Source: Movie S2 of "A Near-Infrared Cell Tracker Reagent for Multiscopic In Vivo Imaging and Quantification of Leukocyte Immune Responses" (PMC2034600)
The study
The authors test VivoTag 680 (VT680), an amine-reactive far-red dye, as a label for following mouse leukocytes in living animals, from whole-body tomography down to single-cell microscopy, in a tumor model of T cell transfer therapy.

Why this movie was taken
It belongs to the single-cell intravital part. CT44 tumor cells (mouse colon carcinoma CT26 expressing an influenza hemagglutinin-EGFP fusion; green) were implanted in a dorsal skin-fold chamber. Cytotoxic T cells specific for hemagglutinin were labeled with VT680 outside the body (red) and injected intravenously about 6 days later. This is a single-panel confocal recording in the living mouse on day 4 after T cell transfer; VT680 was excited at 637 nm and detected above 660 nm. The paper mentions recordings of 30-60 min, but the frame interval and duration of this file are not stated, and no scale bar or clock is visible. Many frames in the file are repeats.

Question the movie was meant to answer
How do the labeled T cells and the tumor cells behave, in position, movement and shape, in the tumor at this time?

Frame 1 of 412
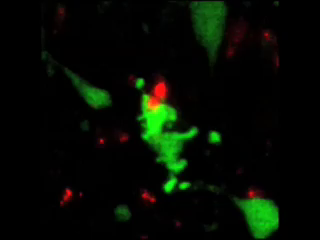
Cytotoxic T cells have entered a living colon carcinoma, and the movie asks how they and their targets behave once they meet. The CT44 cells make an influenza hemagglutinin-EGFP fusion, so the protein that makes them visible also supplies the antigen. From other work, a T cell that recognizes hemagglutinin peptide on MHC class I stops, forms a synapse and delivers perforin and granzymes, and the target then rounds, blebs and fragments over minutes to hours.

Here the tumor cells are in two states. Several are smooth and tapered, with even EGFP, as expected of intact, spread cells. The central one, possibly more than one cell, is ragged, with knobs, a finger-like arm and bright detached-looking pieces nearby. One or two strongly VT680-labeled T cells press into a pocket at its end, and the overlap of signals there suggests close contact, though limited depth resolution could contribute. This fits a tumor cell under attack, but active protrusion or damage from another cause could look similar, and one frame cannot show killing.

Another T cell probably abuts a smooth tumor cell, so proximity alone has not visibly disrupted it. Several more compact, VT680-bright bodies, probably T cells, lie in the spaces between tumor cells. Fainter, punctate VT680 is scattered among them, probably from dye diluted by division and gathered in vesicles, or from debris taken up by phagocytes.

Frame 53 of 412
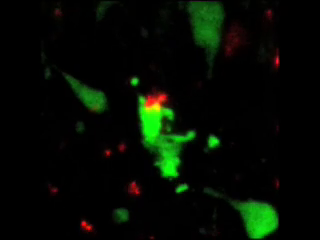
The central T cell or cells have settled onto their tumor cell. The VT680-bright body that stood out from the pocket draws down step by step and spreads across the tumor cell's end, widening the contact. This suggests arrest and adhesion while roaming cells keep moving, perhaps with synapse formation, but VT680 cannot show a synapse or granule release.

The tumor cell is actively remodeling. Its flank smooths, a side knob becomes a hook, and the nearest distal piece joins the body before that end pulls back to a blunt tip. That piece was therefore probably a lobe on a thin neck rather than a lost fragment, weakening my reading of breakup. Actomyosin contraction could drive this, with or without T cell injury. EGFP stays bright, so I see no gross leakage or death.

The T cell beside the smooth tumor cell slides along its border and away, leaving it visibly intact: a brief encounter, not a stable attachment. Another labeled cell advances through the tissue between tumor cells.

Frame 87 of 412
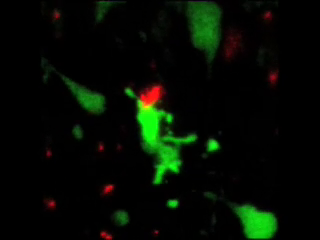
The T cell or cells stay engaged with the central tumor cell, but the contact is dynamic. The irregular VT680-bright mass gathers into a compact, elongated body that leans outward, and its zone of overlap with EGFP narrows, so the earlier spreading was not a steady widening. It may be pivoting on a persistent adhesion; detachment is not visible.

The tumor cell keeps remodeling at both ends. Its blunt distal end splits into two lobes, one stretching into a leg, while the side hook thins and becomes knobbly. Beside the T cell, a bright bead elongates and is now joined to the body by a fine strand, probably another lobe on a thin neck. A distal piece moves farther away, however, so true shedding remains possible. Bright EGFP argues against gross leakage, but not against early injury.

Unattached T cells travel in different directions past nearly static smooth tumor cells, which suggests active migration rather than tissue drift and makes the central cell's arrest stand out.

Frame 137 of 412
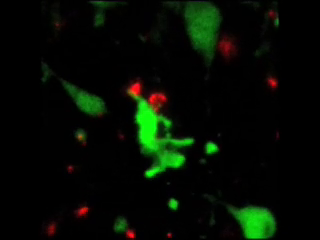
The central contact resolves into two VT680-bright bodies, so what I described as one mass pivoting was most likely two T cells lying together. Division of one cell could also give two bodies, but no clear division figure is visible. One stays on the tumor cell's end and creeps outward along its thin stalk to the terminal knob, as the blunt end tapers. It could be pulling the tumor cell out or simply following a retracting edge. The other moves off, rounds up, then opens into a crescent around a dim center, perhaps the nucleus, and swings back to the tumor cell's flank. T cells thus crawl and re-contact this target instead of staying fixed.

The tumor cell keeps its bright EGFP while its distal leg shortens and swings sideways, which fits active remodeling without visible lysis.

Elsewhere, one T cell draws up against a smooth tumor cell and another reaches a small EGFP-positive body, while others travel the opposite way, as expected of searching cells.

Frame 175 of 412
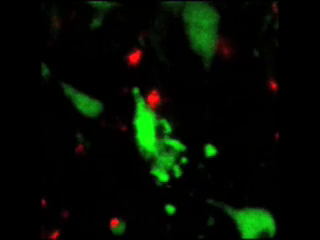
The two T cells on the central target now part ways, so contact with this tumor cell can be brief. The outer one releases the terminal knob, moves quickly clear, then slows a short distance off. The stalk stays extended with little recoil, which weakens my suggestion that the T cell was pulling it out. The other draws its crescent into a compact body and stays on the flank, perhaps in a more arrested contact.

The tumor cell's far end shortens its long side arm and breaks its broad lobe into knobs and beads, some apparently separate. This fits blebbing or early fragmentation after T cell injury, but retraction or thin links outside the focal plane could look the same. The main body keeps bright EGFP, so lysis is not visible.

The sharpest loss of a tumor signal is elsewhere. A small, dim EGFP-positive body keeps a weakly VT680-labeled cell at its edge and holds its EGFP until about frame 167. It then splits into two faint pieces and loses over 80% of its signal by 175, while the labeled cell stays beside it. Abrupt breakup at a contact fits death and leakage of a small tumor cell, or collapse of an earlier fragment. Other tumor cells do not dim, although this small body could still have left the focal plane.

A second small EGFP-positive body survives a T cell crossing it, probably over its surface. The T cell beside the large smooth tumor cell dims, probably by leaving focus, and that tumor cell stays intact.

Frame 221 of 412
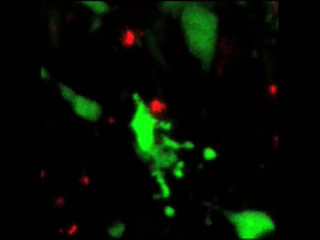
The T cell at the central target's flank lifts slightly off, then comes back: a narrow gap, at most about a third of its own width, opens between about frames 185 and 205, and by the end it is again at the edge with a protrusion pointing outward. Its hold is therefore loose and renewable. Its former partner continues slowly away.

The tumor cell is pushing processes out, so its ragged end is still mechanically active. The distal lobe draws out into a beaded leg; its tip looks detached for a time, then a thin strand again links it to the body. A side arm lengthens and forms a knobbed tip, while the upper hook collapses into a stub. This weakens last note's breakup reading: at least some "fragments" are lobes on necks too thin, or too far out of focus, to see. Actin-driven protrusion fits best, though dying cells can also extend beaded processes. EGFP stays bright, with no visible lysis.

The small body that was breaking up fades to nothing within the first few recorded images and does not return. Its labeled neighbor lingers at the site, then rounds up and crawls away between tumor cells, as a T cell leaving a dead target would, though a focal-plane change could still account for the fading. Another T cell leaves the second small EGFP-positive body, which keeps its signal.

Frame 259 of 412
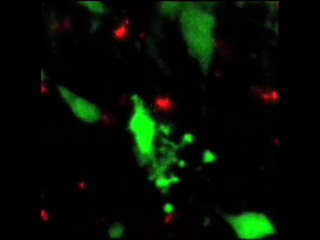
The last T cell clearly attached to the central tumor cell lets go. It stays close against the flank for about the first half of the interval, then lengthens and moves outward, leaving a gap of about half its own width. No other brightly labeled T cell touches the main body, at least in this plane.

The tumor cell's far end still remodels. The broad lobe thins into a dim mesh with gaps, the side arm becomes a fine strand with a round bulb, and the leg shortens into a thick knob that meets a neighboring bead. Retraction of a thin sheet could leave such strands, but beading and thinning would also fit delayed injury after T cell contact. The beads keep EGFP, so they are probably membrane-enclosed. The main body looks saturated, so my earlier reading of no leakage excludes only large losses.

A new labeled cell comes up beside the outlying distal bead, perhaps a T cell probing it or a phagocyte. Another weakly labeled cell reaches a smooth tumor cell's blunt end and stays there, with no visible damage.

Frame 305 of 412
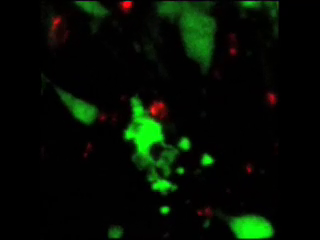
The T cell that let go of the central tumor cell comes back, so that departure was only a pause in serial probing. It extends a process toward the flank, pulls it in, reaches again nearer the main body, then rounds up at its edge with a dim center, probably the nucleus.

The tumor cell bulges on that same side before the T cell arrives, merging with the nearby bead, which fits a reconnected lobe rather than a lost fragment. The new arm and the distal mesh now enclose a rounded gap. On the opposite side a lobe swells outward beside a newly dim patch, perhaps a fold, a vacuole or thinner cytoplasm. Blebbing after injury could cause this, but so could contractile remodeling; most of the body stays bright.

The cell probing the outlying bead elongates and crawls off, leaving it behind, which favors a searching T cell over engulfment. Another streams past a smooth tumor cell's tip, leaving that cell intact.

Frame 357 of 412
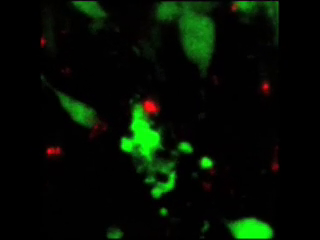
The returning T cell re-engages its target, then keeps crawling. It tightens from a rounded body into a compact one whose tip meets the main body, settles in the notch below the upper arm, and edges along that arm toward its end. This fits repeated, mobile probing better than one fixed synapse.

The tumor cell is probably contracting and redistributing cytoplasm: its main body narrows while the upper arm thickens. The flank lobe swells into a sphere almost cut off from the body, abruptly shrinks, then partly refills, as a bleb does when pressure inflates membrane and actomyosin pulls it back. Injury could drive this, but so could contractility alone. The distal gap fills with dim EGFP, and a small bead joins the leg to form a hook, again favoring hidden connections over shed fragments. Lysis is still not visible.

Elsewhere, one labeled cell travels from a smooth tumor cell's tip toward the outlying bead, another reaches a different tumor cell, and a weakly labeled one lingers at the tapered cell's blunt end. The smooth tumor cells stay intact.

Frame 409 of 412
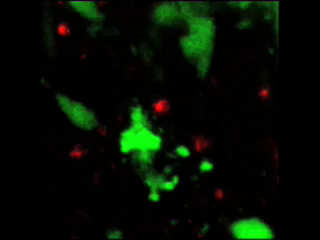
The T cell again leaves the central tumor cell: it crawls off the upper arm early, opens a gap, then rounds up nearby. Contact here is repeated and reversible, although a lethal hit could already have been delivered.

The tumor cell pulls its flank lobe back in. The lobe looks briefly cut off, rejoins through an arch, then fuses into a broad transverse body while the upper arm thins and dims. Cytoplasm is probably flowing between lobes under actomyosin contraction. At the same time the arm's tip frays and more small EGFP specks surround the cell than at any earlier stage. These could be shed membrane after injury or the ends of fine processes. The distal hook splits, but its end piece later shows a fine neck to the body, so apparent separation is again not proof of fragmentation. A farther bead fades out, by clearance or loss of focus. Gross lysis remains unseen.

The large smooth tumor cell, little changed until now, develops a notch in its flank below a neighboring tumor cell; the notch deepens, then levels off. No VT680-bright cell fills it; an unlabeled cell may be pressing in, or the edge is retracting. "Intact" therefore no longer means unchanging.

Elsewhere, a weakly labeled cell touches an outlying bead and moves off. At the tapered cell's blunt end the lingering labeled cell stretches out and crawls away, leaving a faint remnant and an unchanged tumor cell.

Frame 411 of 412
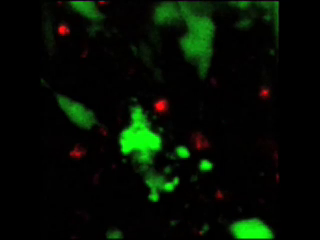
The system barely changes here, over what is probably a single recorded time step. The T cell beside the central tumor cell draws its broader, uneven body into a compact round one without moving closer or farther. It has probably paused between crawling steps, though a small shift in depth could also trim its outline. The weakly labeled cell near the outlying beads changes shape slightly, its edge spreading toward the tumor cell while it stays in place.

The central tumor cell keeps its broad body, dim distal mesh and EGFP-bright knobs, so its remodeling is slow on this scale and no sudden lysis follows the T cell's departure. The notch in the large smooth tumor cell persists at essentially the same depth, so it is neither healing nor spreading visibly, and one step cannot tell a movable edge from damage.

The movie therefore ends with T cells that touch and leave repeatedly and a remodeling target whose fate is unresolved. It shows neither a completed kill of that target nor that it escaped injury.

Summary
Cytotoxic T cells crawl through the tumor, stopping and touching hemagglutinin-EGFP tumor cells, while one central target remodels continuously. The interval is unstated, so times are frame numbers. At frame 1, T cells press into the target's ragged end; by about 105 they resolve into two, and by 137 one is at the outer tip and one at the flank. The outer cell leaves by 175. The other lifts off slightly around 185 to 205, is back at the flank at 221, detaches by 259, touches again at 293, sits against the upper arm at 357, and is separate again from about 370 to 411. Meanwhile the target extends and retracts arms, beads its distal end, and inflates a side lobe that later rejoins the body (357 to 411). Actomyosin contraction probably drives this, with or without T cell injury. The main body stays EGFP-bright, so no gross lysis is visible. Elsewhere, a small EGFP-positive body with a labeled cell attached breaks up and vanishes (167 to 183). Most smooth tumor cells change little beyond slow shared drift, although one is deeply notched by the end. Other T cells pass between tumor cells or pause briefly beside them.

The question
The movie answers this partly. It clearly shows where the cells are and how their shapes change: T cells lie against the central target (frames 1, 137, 221, 357) and also in the spaces between tumor cells. They move, change shape, and make reversible contacts; the separations around 259 and at 411, with a return between them, show this best. Tumor cells mostly hold position, but the central one remodels strongly, while smooth neighbors mostly keep their form. The movie does not show whether the T cells cause this remodeling or kill the target: the target is already ragged at frame 1, there is no death marker, and its fate is unresolved at 411. The small body's breakup is the best candidate for a kill, but a single plane cannot prove it. Without a scale or clock, speeds and contact durations cannot be measured.

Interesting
First, a labeled T cell returns to the same target. It can be followed through every recorded image with no other bright cell close by, so I am confident that it is the same cell. This could mean serial probing with damage adding up; in melanoma, most T cell contacts were brief and nonlethal, and sublethal hits accumulated over several contacts [PMC8410835]. Nothing here reports hits. A calcium reporter in the tumor cells could test this.

Second, a small EGFP-positive body holds its signal through prolonged contact with a labeled cell, then splits and loses it within a few recorded images (167 to 183), and the labeled cell later moves off. Killing, collapse of an older fragment, or a move out of focus could explain it; other tumor cells do not dim, and a slight rise in their brightness hints at a small depth shift. My confidence in killing is moderate to low. Volumetric imaging with a caspase reporter, using T cells lacking perforin or antigen specificity, would decide.

Third, the target's side lobe swells, looks cut off, and rejoins the body, and several distal "fragments" reconnect. Reversible blebbing or membrane repair after sublethal injury could explain this. I am confident about the remodeling, less about the cause. Membrane and actin reporters imaged in depth would help.

